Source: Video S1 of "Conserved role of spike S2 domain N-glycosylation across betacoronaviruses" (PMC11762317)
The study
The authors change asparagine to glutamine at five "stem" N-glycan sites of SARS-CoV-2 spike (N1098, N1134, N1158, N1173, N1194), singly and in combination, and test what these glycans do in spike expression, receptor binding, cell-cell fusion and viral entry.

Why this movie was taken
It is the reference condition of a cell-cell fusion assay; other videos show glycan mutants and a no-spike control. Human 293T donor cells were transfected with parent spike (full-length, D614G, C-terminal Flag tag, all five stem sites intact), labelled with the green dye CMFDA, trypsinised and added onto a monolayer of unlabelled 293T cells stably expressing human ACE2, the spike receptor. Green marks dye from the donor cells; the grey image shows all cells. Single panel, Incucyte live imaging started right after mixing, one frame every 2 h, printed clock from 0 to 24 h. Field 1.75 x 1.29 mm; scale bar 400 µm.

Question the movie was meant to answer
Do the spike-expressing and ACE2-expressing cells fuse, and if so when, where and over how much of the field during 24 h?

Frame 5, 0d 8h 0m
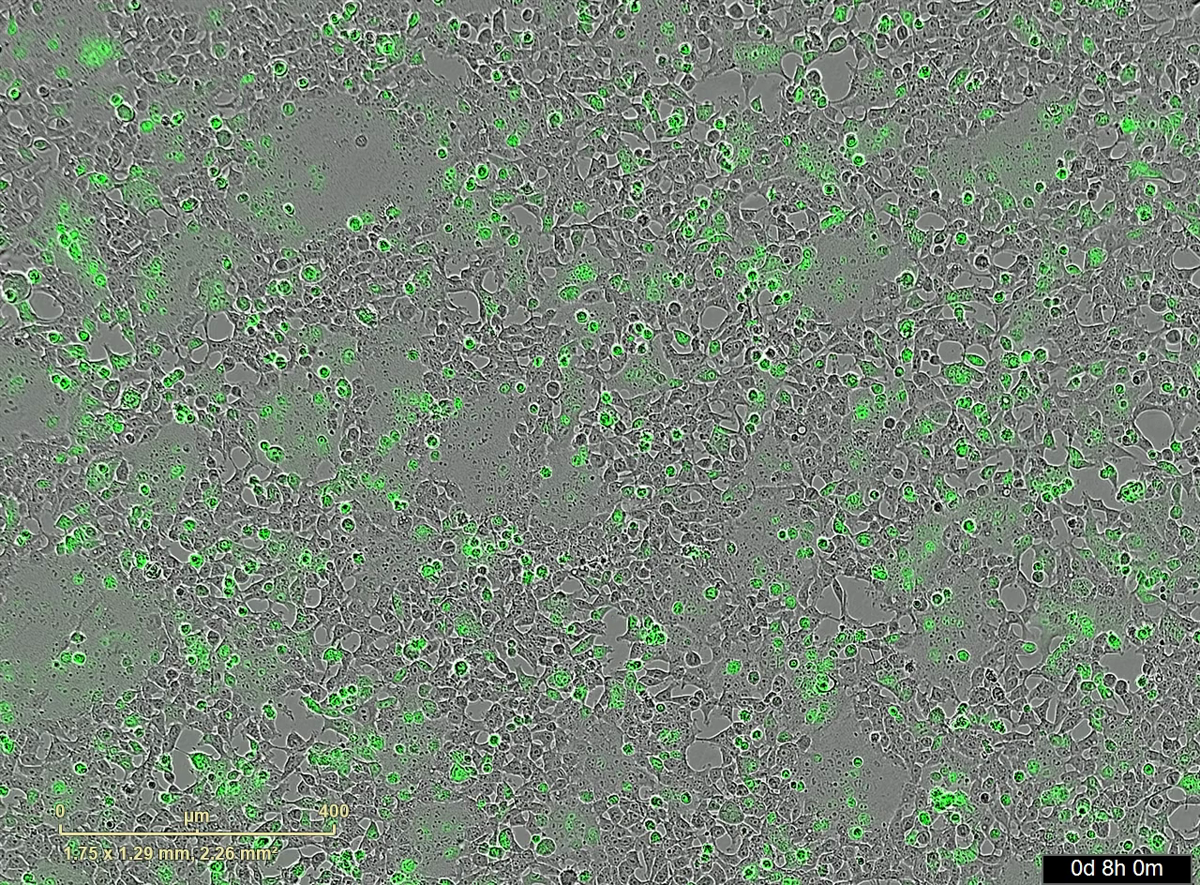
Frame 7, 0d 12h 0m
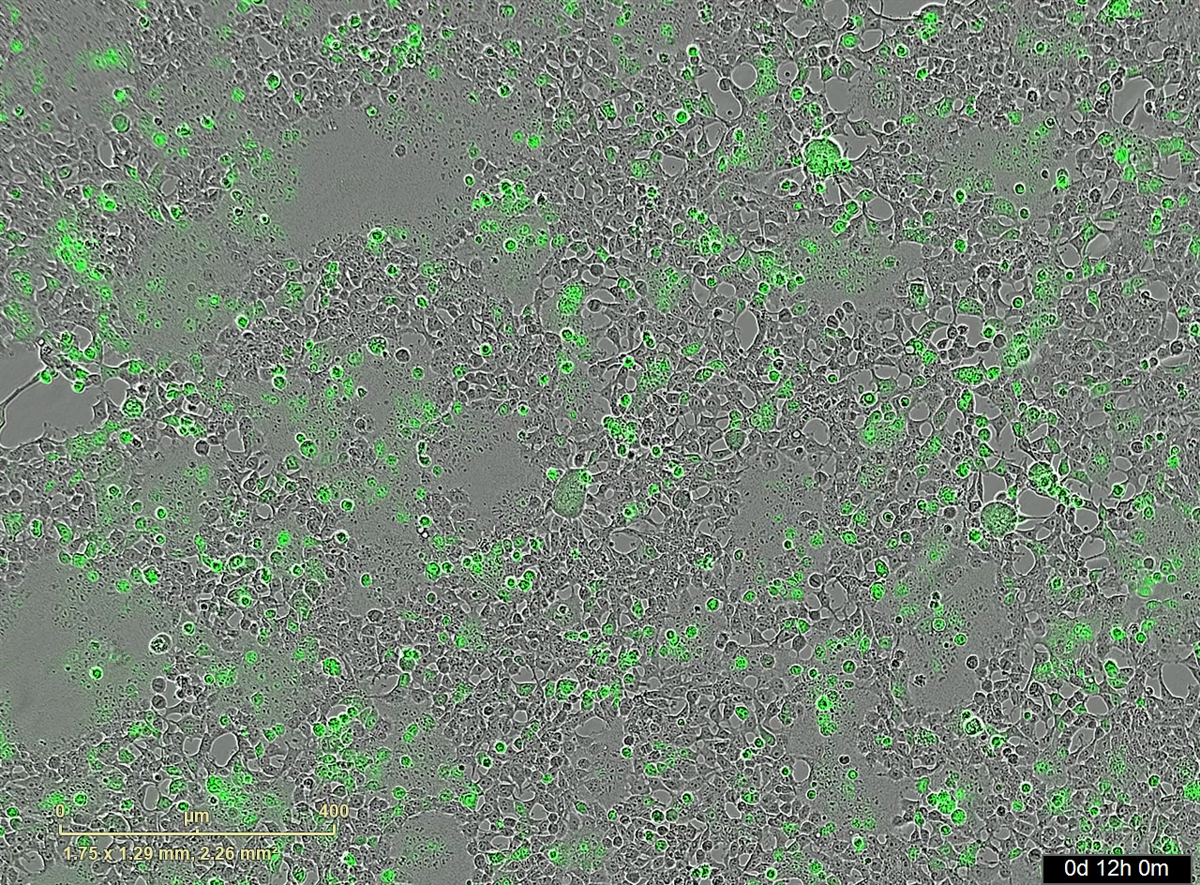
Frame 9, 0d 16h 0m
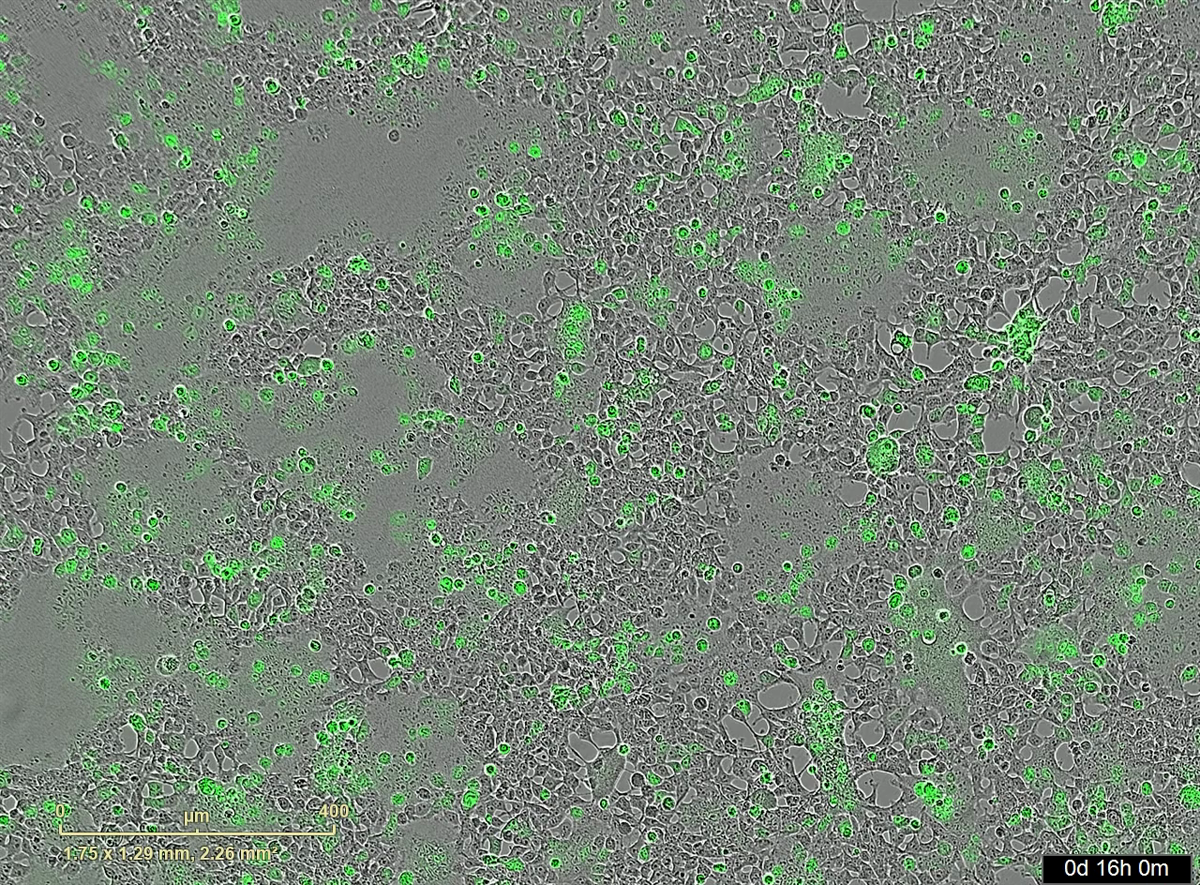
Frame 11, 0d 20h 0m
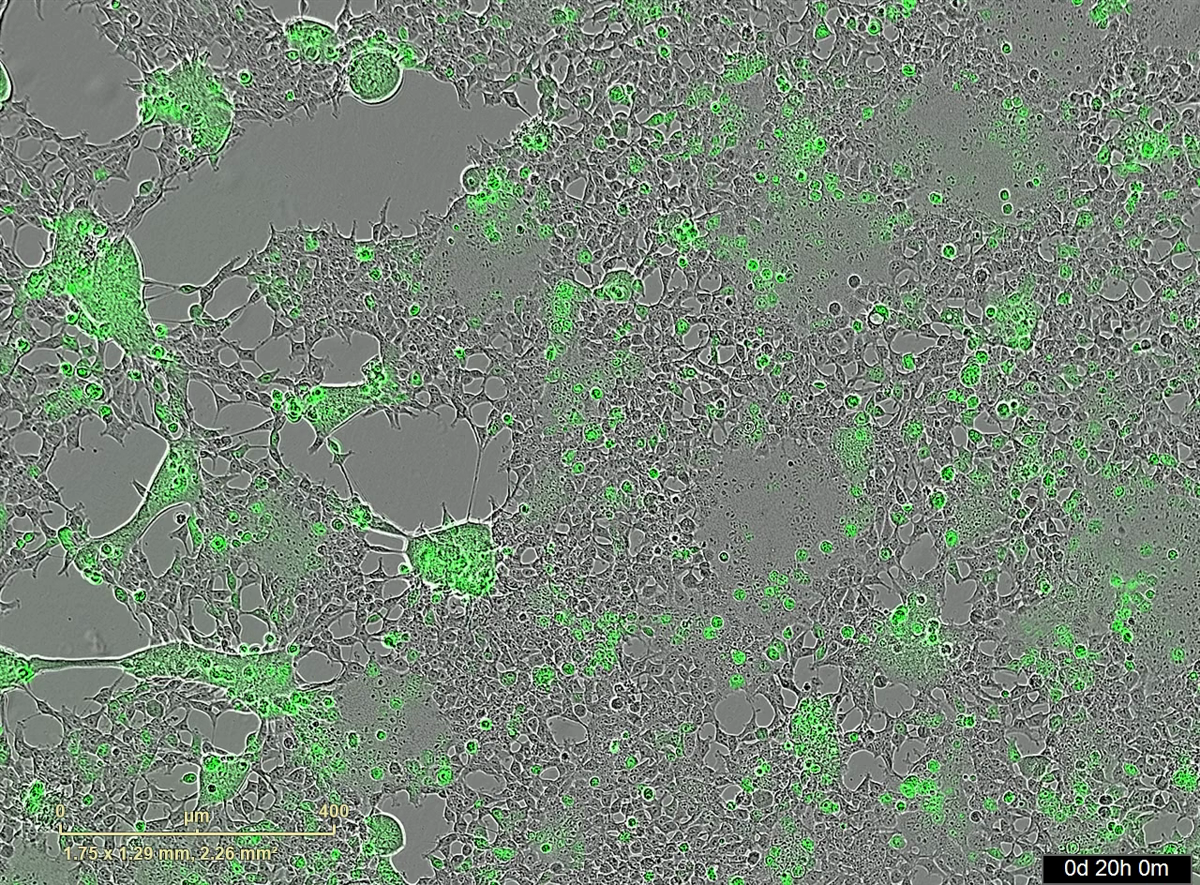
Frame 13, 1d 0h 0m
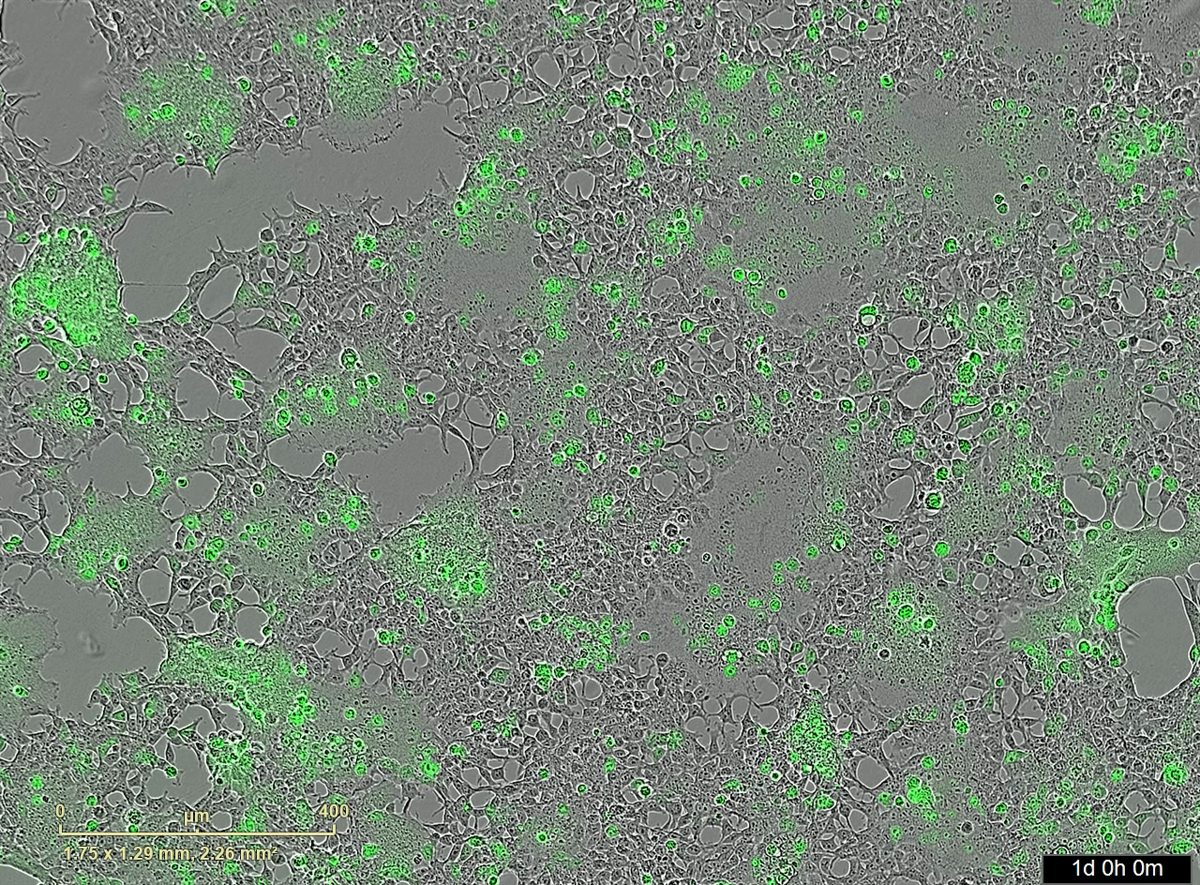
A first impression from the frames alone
Holes open where syncytia had cleared their centres, as in dewetting of a thin film. Seen: smooth, granule-free zones at 12–16 h lie where round, smooth-rimmed holes about 170–200 µm wide appear at 18 h. These then become large gaps by 20 h. Rims are smooth and concave at first, and many gap margins are jagged or scalloped later. Known: round holes with taut rims form in contractile sheets and large thin cells when tension exceeds adhesion. Inference: moving nuclei and organelles outward may leave a thin, weakly adherent lamella that nucleates a tear, so internal organisation would predict where the syncytium fails. With 2 h sampling and few holes, the link is still spatial coincidence.

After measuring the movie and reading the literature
Giant fused cells pull away, leaving round holes
Giant cells made by coronavirus spike fusion develop smooth, nearly empty zones, and six of thirteen such zones in one movie were largely bare by 20 hours; the holes match these zones only in part and several zones regained cell contents first, so shrinking and peeling of the whole giant cell fits better than a tear in a thin centre, though no force was measured.

What cannot be tested comes first: this is one wild-type field at two-hour intervals, with no actin, thickness, adhesion or death marker. No hole is caught starting, so any cause is inferred.

Spike-bearing cells fuse with ACE2 cells into broad syncytia whose granular contents lie at the margin, leaving smooth patches. These are covered, not bare: in the same 16 h frame their texture is about 3.5 times that of true gaps. They reach 5.3% of the field at 16 h; bare area then rises from 0.2% to 2.6% at 18 h and 8.2% at 20 h. None of four other movies, all lacking large syncytia, shows this.

The first reader proposed that cleared centres tear like a dewetting film. The link is partial. Six of 13 clear zones were at least 40% bare by 20 h, but only 2 of 6 holes at 18 h and 4 of 7 gaps at 20 h lie at least half inside one. Overlap exceeds shifted masks (0.43 against 0.06), yet at 18 h this rests on one syncytium (p=0.13 without it), and at 24 h overlap is zero. The null was not limited to syncytia.

Between 16 and 18 h, green content more than doubled in still-covered parts of 7 of 12 zones, against 0 of 21 zone-steps earlier under identical selection. So refilling is a sudden event, not a selection effect. Whether it comes before opening is visible in only four zones: two more than doubled, two rose 1.4-fold. One strongly refilled zone never opened. The clearest case, lower left, refilled while unbroken and became a cable with gaps on both flanks. Both main holes border syncytium and unfused cells, by eye, and one syncytium balled up and then respread.

I favour shortening and peeling of whole syncytia (about 55%). A tear nucleated in a thin centre (about 25%) remains good for the upper-left hole, 89% inside its clear zone. Death (about 15%) cannot be excluded without a dye.

The source paper states rupture when membranes were over-stretched, draws dots at the syncytial rim and plots only 16 h area. Pyroptotic rupture of spike syncytia and hole-then-cluster dewetting of contractile sheets are known. What remains is the abrupt refilling of cleared zones around the time of failure, counted in one movie: a modest lead for minute-scale imaging with actin and a death dye.

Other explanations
(a) Thin cleared centre nucleates the tear, i.e. dewetting (about 25%). For: 0.43 against 0.06 overlap at 18 and 20 h; upper-left hole; smooth rims; 6 of 13 zones bare by 20 h. Against: 18 h enrichment depends on one zone (p=0.13 without it); mid-left hole overlaps 13%; 0.00 overlap at 24 h; lower-left zone refilled unbroken first. Needed test, not possible: minute-scale imaging of the first opening. 
(b) Death of the syncytium as main cause (about 15%). For: pyroptotic rupture of spike syncytia by 12-24 h in other cells (PMC8384103); sudden mixing at 18 h could be loss of internal order in dying cells. Against: retracted masses keep green dye and 1 respreads. Needed test, not possible: death dye or caspase block. 
(c) Pre-existing gaps, focus, gain or contrast artefact (under 3%). Against: checks. 
(d) Overlap only reflects syncytium size: the largest syncytia have the largest clear zones and fail first. Not excluded; compatible with the best explanation or (a).

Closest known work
Nearest: PMC11762317 (source, opened), same movie, states rupture from over-stretching. Left as new: the timed refilling at 16-18 h, and gaps not confined to cleared zones. 
PMC8384103 (opened): spike/ACE2 HeLa and A549 syncytia bubble and rupture at about 12-24 h by caspase-9/3-GSDME pyroptosis. Same late failure; no cleared zones or retraction in the text read. 
PMC10008632 (opened at passages): contractile smooth-muscle sheets open holes, retract, tear off, round up; brittle fracture then active dewetting. Same sequence; multicellular sheet, not a syncytium. 
PMC8104966 (opened at passages): U2OS spike/ACE2 syncytia with nuclei clumped centrally, vacuoles at 48 h, remnants at 72 h. Differs in layout and timing. 
PMC5490010 (opened at passages): cellular dewetting tunnels about 10 um wide in toxin-treated endothelial cells; about 15 times smaller. 
PMC10959525: abstract snippet only.

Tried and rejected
Focus, gain or duplicate-frame artefact. Clear zones being bare (rejected). Selection bias as the whole cause of refilling (rejected), though it explains small texture rises (median 1.2-1.3x at earlier steps). My earlier use of persistently clear pixels had the same bias and is replaced by a check. Strict clear-zone-to-hole match (2 of 6 holes at 18 h). Rim scoring by sector (inconclusive; rims by eye only). Motion field not attempted because registration failed.

